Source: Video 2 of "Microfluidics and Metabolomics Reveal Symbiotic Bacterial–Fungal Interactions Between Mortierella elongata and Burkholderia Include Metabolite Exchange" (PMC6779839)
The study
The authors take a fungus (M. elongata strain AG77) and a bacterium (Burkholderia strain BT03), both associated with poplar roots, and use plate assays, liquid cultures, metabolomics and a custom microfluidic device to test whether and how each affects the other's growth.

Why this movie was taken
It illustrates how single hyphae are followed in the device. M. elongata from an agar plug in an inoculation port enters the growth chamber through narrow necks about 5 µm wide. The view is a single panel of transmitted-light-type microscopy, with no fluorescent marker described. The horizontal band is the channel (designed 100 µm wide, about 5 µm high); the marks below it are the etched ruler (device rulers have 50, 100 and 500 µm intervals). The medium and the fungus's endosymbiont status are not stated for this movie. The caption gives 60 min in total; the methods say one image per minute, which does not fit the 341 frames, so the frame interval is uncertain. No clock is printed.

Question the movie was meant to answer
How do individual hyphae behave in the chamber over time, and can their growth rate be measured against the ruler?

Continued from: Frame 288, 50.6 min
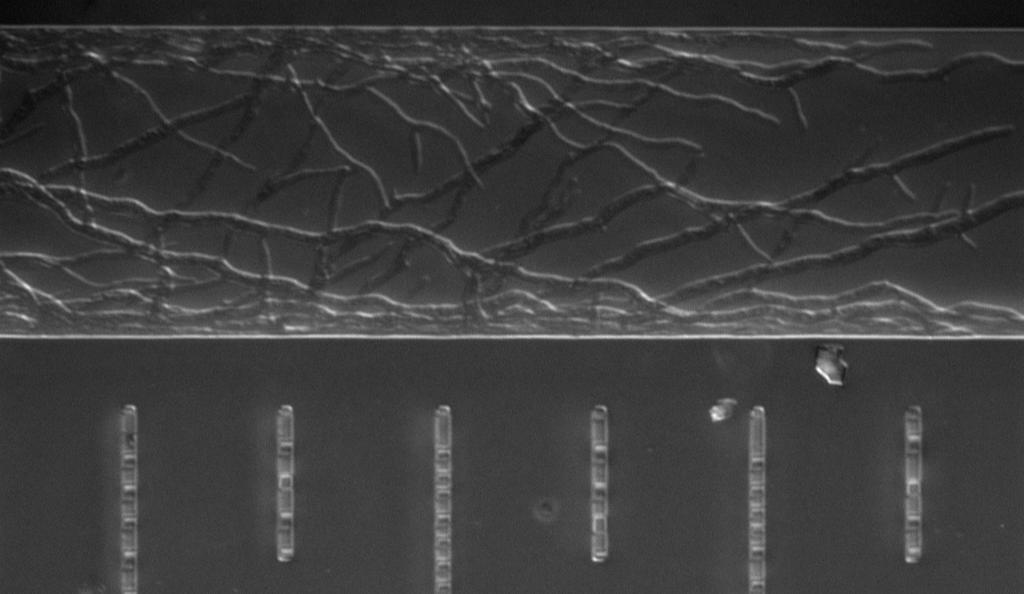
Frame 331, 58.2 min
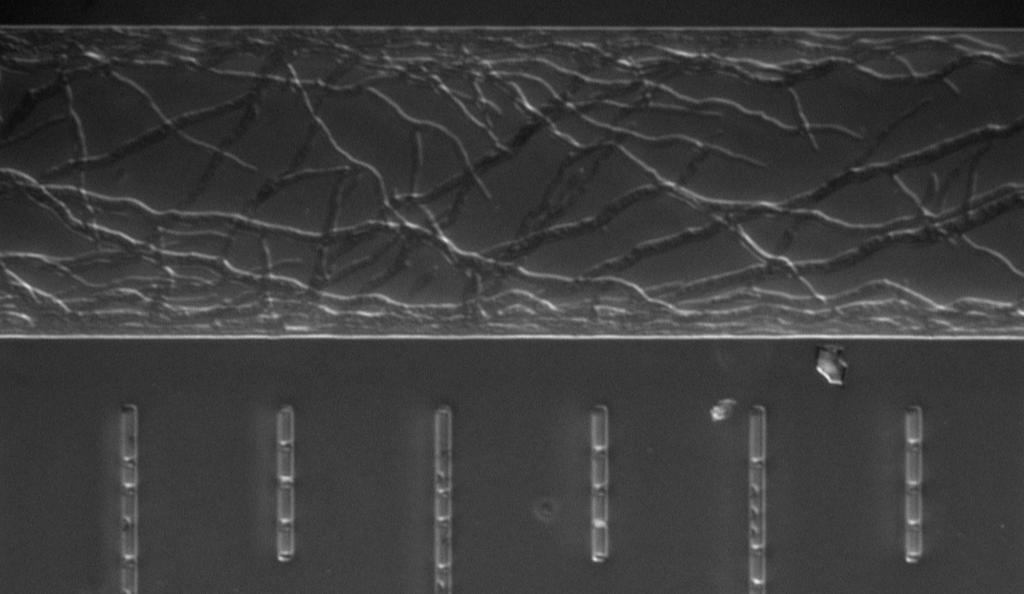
The mycelium is turning its explored territory into a denser network, because the leading apices have left the view and growth here now comes mostly from secondary branches. The middle fan branch has exited too. The young laterals noted earlier have become working hyphae: one on the lowest fan branch gains nearly 20 µm and reaches the edge of the view, and a new ascending one beside the middle branch gains roughly 20 µm. Two hyphae below the upper wall add about 21 and 27 µm. That is around 3 µm per minute if the timing holds, slower than the leaders' 5, so these apices probably receive less vesicle supply.

The spur that had reached the lowest fan branch emerges beyond it by about 54.4 min and continues to the lower-wall bundle, which now favours crossing over fusion.

Growth remains uneven: one descending hypha near the inoculated side barely changes. The long-time leader's arch also holds its shape, so no further buckling is evident as the branches spread.

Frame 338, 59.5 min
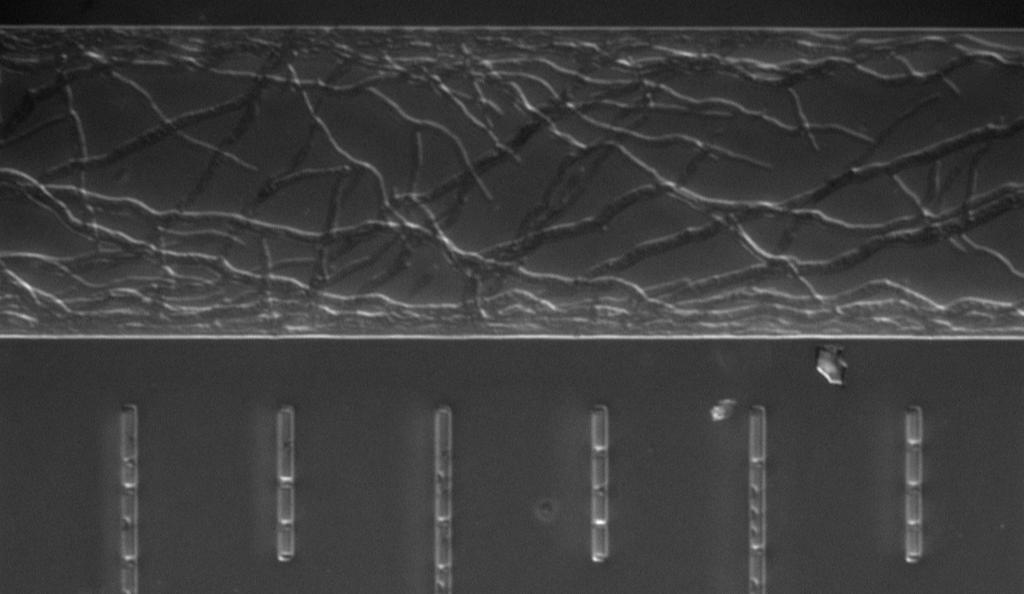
The mycelium is still filling in its network through secondary apices, which run at quite different speeds, with no general stop. Over this short interval the foremost free tip below the upper wall gains about 4 µm, and its neighbour and the ascending lateral near the middle fan branch each gain roughly 3 µm. That is about 2–3 µm per minute if the timing holds, or about 0.4–0.5 at one frame per minute, slower than the former leaders. Two small laterals between the central hyphae do better: they gain about 6 and 5 µm, or 4–5 µm per minute on the same timing, close to the leaders' pace. Being a late or small branch therefore does not by itself limit an apex.

A short descending branch now emerges a few micrometres beyond the thick diagonal hypha it had reached, which favours crossing over fusion.

Other free tips, including two descending ones, show no clear gain beside these active neighbours. Such uneven growth again suggests control at each apex, probably through local vesicle supply, rather than a shared turgor loss. The old arches hold their shape, consistent with stiffened walls.

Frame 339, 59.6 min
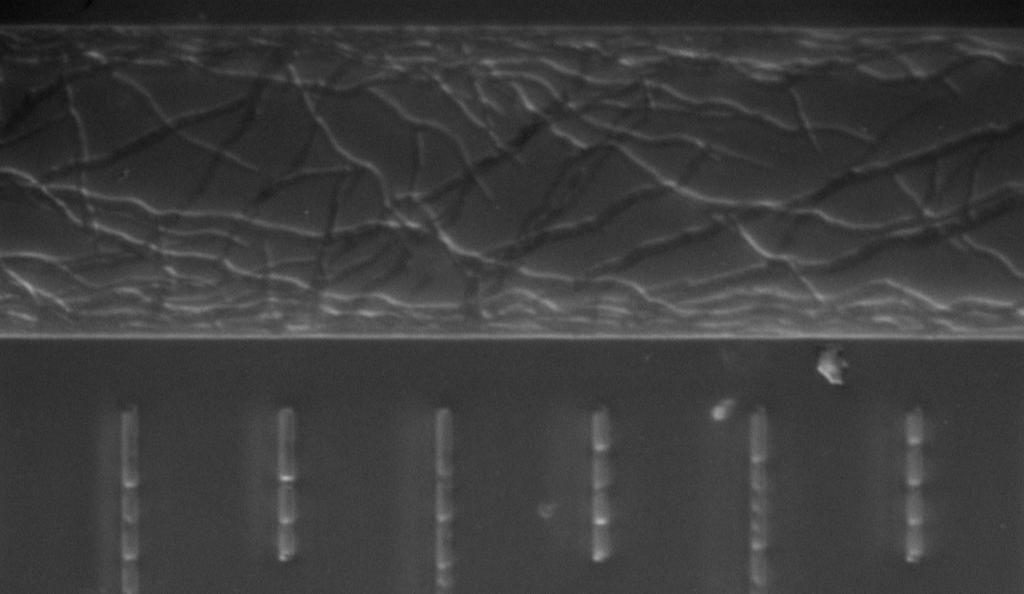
The mycelium shows no measurable growth or rearrangement over this brief interval. The free apices below the upper wall, the ascending lateral near the middle fan branch and the descending tips near the inoculated side all lie where they did. At their recent 2–3 µm per minute, if the timing holds, these secondary tips would add less than about half a micrometre, so the lack of visible gain does not mean that they have stopped.

The hyphae look fainter and softer only because focus has shifted, since the etched ruler blurs with them; this is not lysis, emptying or thinning. The crossings between the central and lower-wall hyphae and the former leader's arches keep their positions, which fits a stiffened older network that neither slackens nor buckles further. Whether any of those contacts have fused remains unresolved.

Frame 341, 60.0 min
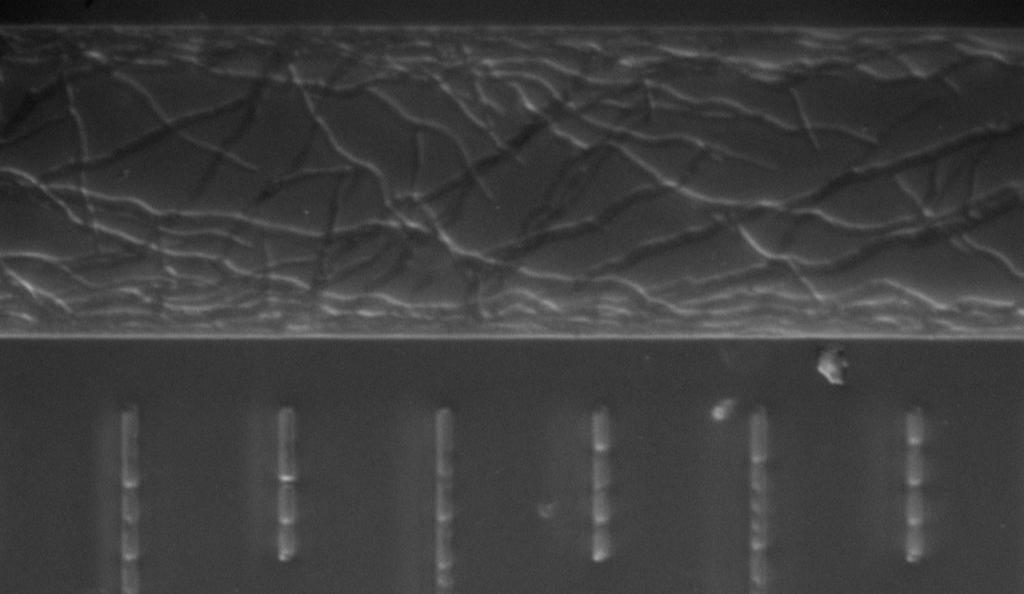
The mycelium is still extending slowly at its secondary apices as the movie ends. The foremost free tip below the upper wall and its neighbour each gain roughly 1–1.5 µm, near the limit of measurement but matching their recent pace of about 3 µm per minute if the timing holds. A small lateral between the central hyphae also seems to lengthen slightly. The lack of visible gain just before therefore reflected the short interval, not a stop. The descending tips near the inoculated side show no clear advance, so growth remains uneven between apices, probably through local vesicle supply or wall softening.

The arches and crossings behind the tips keep their shape, as expected of stiffened wall. Individual hyphae can thus be measured against the ruler, but their rates vary with apex and time, and absolute values depend on the uncertain frame interval. Whether any contacts have fused remains unresolved.

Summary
*Mortierella elongata* colonises the chamber through hyphae that lengthen at their tips. In fungi generally, turgor and vesicle delivery expand the soft apical wall, while the wall behind stiffens. Here, older segments mostly held their place as apices advanced, although some were bowed away from the lower wall, usually as other hyphae grew in beneath them. From 0 to 18 min, two central leaders extended nearly in step while branches began linking the hyphae behind them. The upper leader nearly stalled from about 18.7 to 22 min, then recovered. By 28–36 min, branches fanning into open space matched the leaders' pace. The long-time leader faltered close to the lower wall at about 36–43 min, while other tips kept growing, then recovered and left the view by 50.6 min. From then to 60 min, secondary branches, many slower but some nearly as fast as the leaders, filled in the network. Growth therefore seems to be set largely at each apex, probably through vesicle supply or wall softening, though neither was seen.

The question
The movie answers this partly. Individual hyphae explore by steady tip growth, branch, follow walls, push neighbours aside or cross them, and sometimes pause. Distances can be measured against the ruler, whose 50 µm spacing is inferred from the channel width: the leader advances about 79 µm between 0.0 and 17.6 min, and about 53 µm more by 28.4 min. That gives 4.5–5 µm per minute on the 60 min timing, but about 0.8 at one frame per minute, so absolute rates remain uncertain. Relative rates are clearer: later secondary tips often ran at 2–3 µm per minute on the same timing, but two small laterals reached 4–5, and some tips stopped. Crowding and tips leaving the view limit tracking by 50.6 and 60.0 min. One movie cannot show any bacterial effect.

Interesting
First, single apices stall and recover while others keep growing (upper leader, about 18.7–22 min; long-time leader, about 36–43 min). This could mean that the tip's growth machinery briefly falters or reorganises. The stalls are clear; their causes are not. Labelling vesicles or calcium at the tip, with a verified frame interval, would test this.

Second, growing tips displace other hyphae. The leader's first bow starts at about 9 min, before its own tip reaches the wall and as short hyphae grow in beneath, and later lifts also follow neighbours. At 36–37 min a fan branch pushes its neighbour about 3 µm aside. I am fairly confident of wedging; buckling behind a blocked apex may add to it, most plausibly around 24–28 min. A branch arises from an arch's crest by 29.6 min, but one case cannot link bending to branching. Deflectable pillars and controlled bending would test both.

Third, many hyphae meet and continue past each other, with no clear avoidance. Crossing without fusion is likely at several contacts, but later fusion remains possible. It could let the mycelium fill space densely without sharing cytoplasm there. Photobleaching or dye transfer across contacts, with confocal sections, would tell.

